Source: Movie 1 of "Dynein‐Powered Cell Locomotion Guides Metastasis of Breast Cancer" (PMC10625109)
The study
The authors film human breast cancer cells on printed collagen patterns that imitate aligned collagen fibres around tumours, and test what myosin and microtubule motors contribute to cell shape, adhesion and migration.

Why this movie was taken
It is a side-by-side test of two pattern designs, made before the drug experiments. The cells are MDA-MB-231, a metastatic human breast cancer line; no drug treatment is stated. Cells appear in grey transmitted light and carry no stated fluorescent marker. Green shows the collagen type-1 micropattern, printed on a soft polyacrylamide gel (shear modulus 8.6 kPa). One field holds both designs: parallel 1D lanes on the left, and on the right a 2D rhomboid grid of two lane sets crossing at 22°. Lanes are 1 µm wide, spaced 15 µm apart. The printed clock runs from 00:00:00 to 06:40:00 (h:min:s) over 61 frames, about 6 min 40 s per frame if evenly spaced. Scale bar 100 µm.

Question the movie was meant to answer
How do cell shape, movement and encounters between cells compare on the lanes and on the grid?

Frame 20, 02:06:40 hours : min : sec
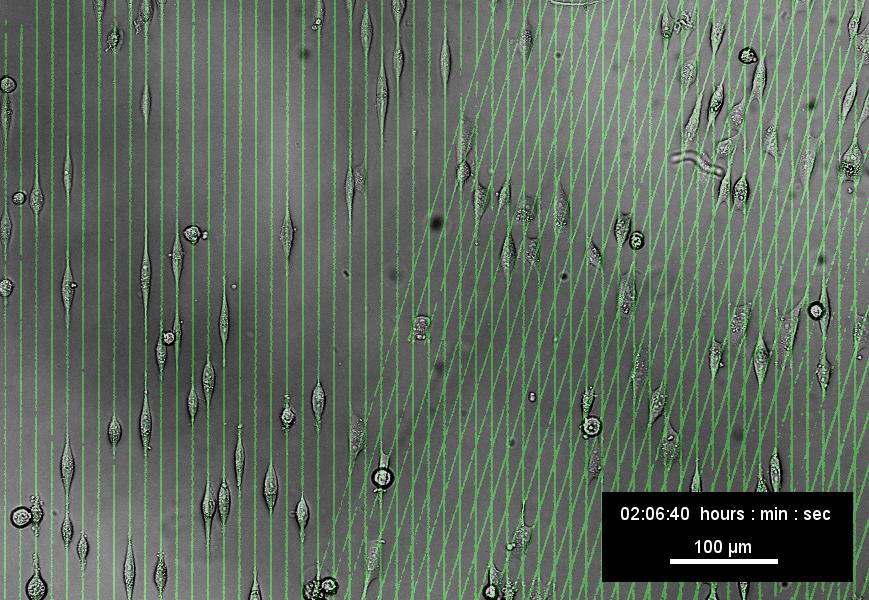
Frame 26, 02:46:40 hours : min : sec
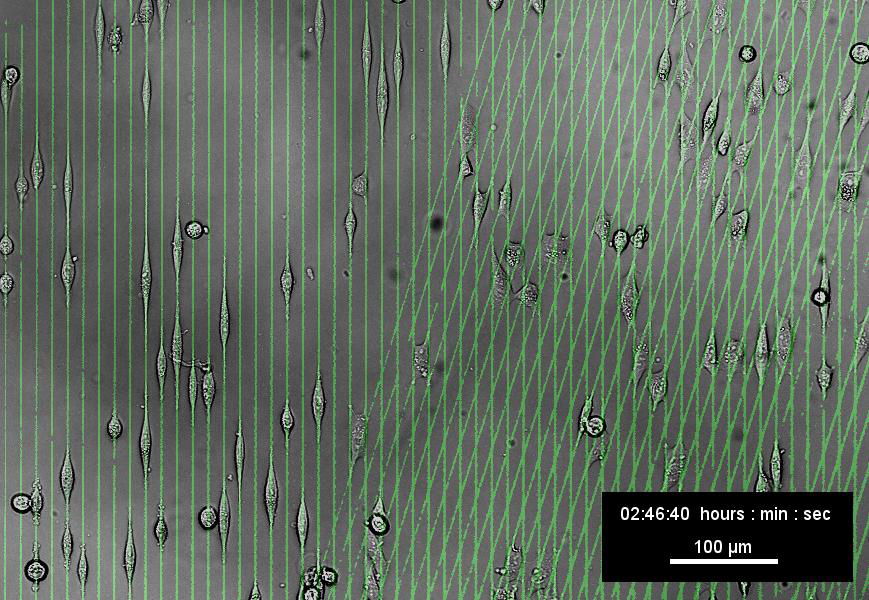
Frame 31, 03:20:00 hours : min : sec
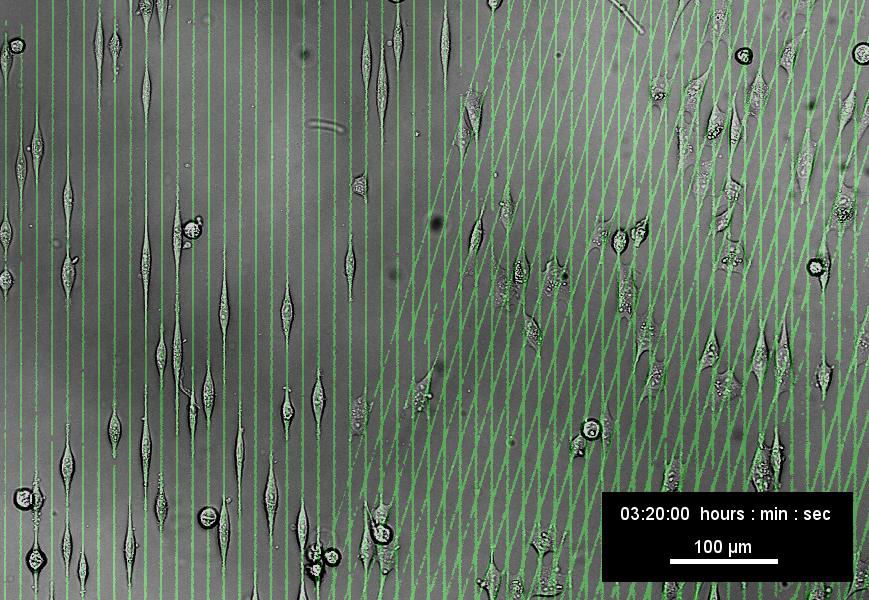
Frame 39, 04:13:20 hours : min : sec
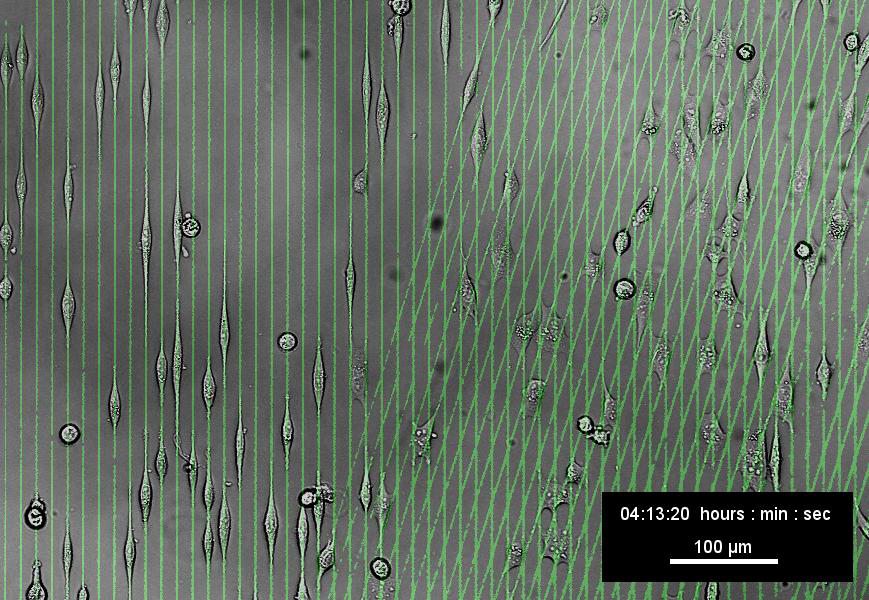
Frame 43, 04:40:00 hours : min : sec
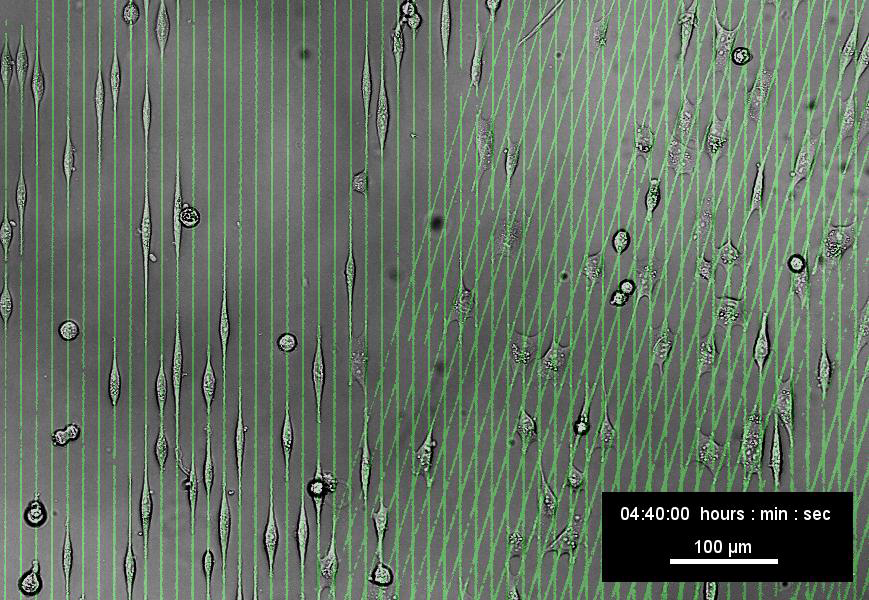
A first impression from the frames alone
Rounded, weakly attached cells are transported tens to about 100 µm by crawling neighbours, on both designs. Seen: four bright-edged, non-spreading bodies travel roughly 70–110 µm, each touching an elongated, moving cell. One rides beside a lane spindle. A ragged cluster climbs the bottom-centre lane at about 02:26–05:00. A ball at the end of a tapered cell moves down the border at about 02:06–05:20. The fourth is on the grid. Isolated balls on the lanes that later divide barely move while round, which gives an internal comparison. The notes describe only the first case. Inference: tethers or cell–cell adhesions let one gripping cell tow or push a cell with no traction of its own, so 1 µm tracks could still move non-motile or dying cells. The ball near the top of the grid stays put while others pass, so contact alone is probably not enough.

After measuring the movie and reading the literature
Some rounded cancer cells ride on crawling neighbours
In this film, two round breast cancer cells, one on the lanes and one on the grid, were carried about 90 to 105 µm while touching a crawling neighbour: one stayed put until the neighbour's body drew level, the other turned back when its neighbour did.

Four rounded bodies travel far while touching another cell. Carriage is measured in two. The bottom-lane ball fails the velocity test (r=0.09), and the border ball could not be tracked.

A rounded cell has little grip, so on 1 µm collagen tracks it should wait where it rounded. Most do: four balls without an obvious carrier moved about 2-6 µm per 40 min, though a fifth moved 14 µm.

The strongest case is on the lanes. A blebbing cell rounds beside a spindle on the next lane. It recoils about 15 µm while rounding, then for 107 min ends within 2 µm of where it was while the spindle climbs 25 µm. When the spindle's body is level, both move, 106 and 110 µm. Where the two measurements do not overlap, velocities agree at zero lag (r=0.99) and less when shifted. The ball is its own before-and-after control.

On the grid, a ball goes up 86 µm and back down 63 µm beside one cell. The by-eye carrier track gives velocity r=0.85, against at most 0.41 for shifted tracks and -0.03 for a nearby spindle. An automated check of the ascent gave 0.79 and 0.67; a third strip gave -0.09 after apparently losing the carrier. The reversal rests on the by-eye track.

The bottom cluster climbs with a spindle and drops one ball, which respreads within about half an hour. Position agrees (r=0.90) but steps do not. The border ball moves about 110 µm by eye, apparently passing between cells, and may have gripped the track itself.

Four more rounded cells touching or next to a neighbour were not carried far. Contact is therefore not enough. In Movie 2 a mitotic ball and its neighbour both move up, but the ball starts across a gap and its steps do not match (r=0.11), so I no longer count it. Movies 2 and 3 hold other by-eye candidates only.

What is seen is co-motion. Adhesion, lack of traction and viability are untested; this movie has no label and no contact was cut. Ball 1 looks as if it is dying.

The paper's passages, Figure S1 and Figures 2-3 do not show such pairs. The principle is known: amoebae drag beads only after contact, and astrocytes drag corpses. What remains new is two examples with carcinoma cells on collagen patterns, and a caution, untested here, that centroid tracking may count passengers as migrating cells.

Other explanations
(a) One cell, or sisters: excluded for case 1 (separate lane cells before rounding); unlikely for case 2 (ball shifts around the cell); open for case 4. 0.05 for cases 1-2, 0.3 for case 4.
(b) Ball crawls itself, the two moving together or along the same track: against it, 107 min of near-immobility in case 1; not excluded for case 3 (velocity r=0.09), case 4, or the Movie 2 mitotic ball, which moved across a gap towards its neighbour. 0.08 for cases 1-2, 0.35 for case 3, 0.5 for case 4.
(c) Rounding recoil: explains the first 15 µm of ball 1, not the later 106 µm. 0.02.
(d) Drift or flow: other balls and specks stay put while carried balls go both up and down. 0.01. A local current acting on loose balls alone would not give zero-lag coupling.
(e) Coincidence, or selection of good cases by eye: shift and wrong-neighbour controls argue against it for case 2; lag test for case 1. 0.03 for these two, higher for the rest.
(f) Early engulfment rather than surface adhesion: ball 1 stays outside the spindle for hours, but a phagocytic grip is not excluded. 0.15.

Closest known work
Nearest: PMC6364505 (opened), Dictyostelium 'trucks': beads stay stationary until a cell touches them, then are dragged by unspecific adhesion. Same sequence as case 1; differs in cargo (inert beads) and carrier (amoebae).
PMC3312890 (opened): astrocyte processes stick to dead cells and drag them in; a neuron pulls a dead cell. Same: corpses moved by living cells; differs: non-migrating astrocytes, ending in engulfment.
PMC8460252 (opened): zebrafish progenitors dragged by moving tissue through apical contacts; differs: embryo tissue.
PMC8918985 (opened): keratocyte leaders with substrate-detached followers; differs: sheets, focus on membrane tension.
Left as new: two examples of a rounded carcinoma cell carried by a single sister cell on collagen lanes or grid; none found in searches 25-28, 33-35, 37, which are not exhaustive.

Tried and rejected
Phase-correlation drift check locked onto the periodic lanes. First ring-filter seeds for upper, right and iso_left2 were wrong; the filter lost the upper and border balls; a texture tracker recovered the upper ball but not the border ball. Final tests: case 2 confirmed in 2 of 3 strips, case 3 and the Movie 2 mitotic ball failed on velocity. The short steps there may be below tracking noise, so these failures do not disprove carriage. A supposedly isolated Movie 2 ball was mistracked and dropped. Withdrawn from the first report: that a mitotic cell is shown to be carried, and that isolated balls never move more than a few µm.

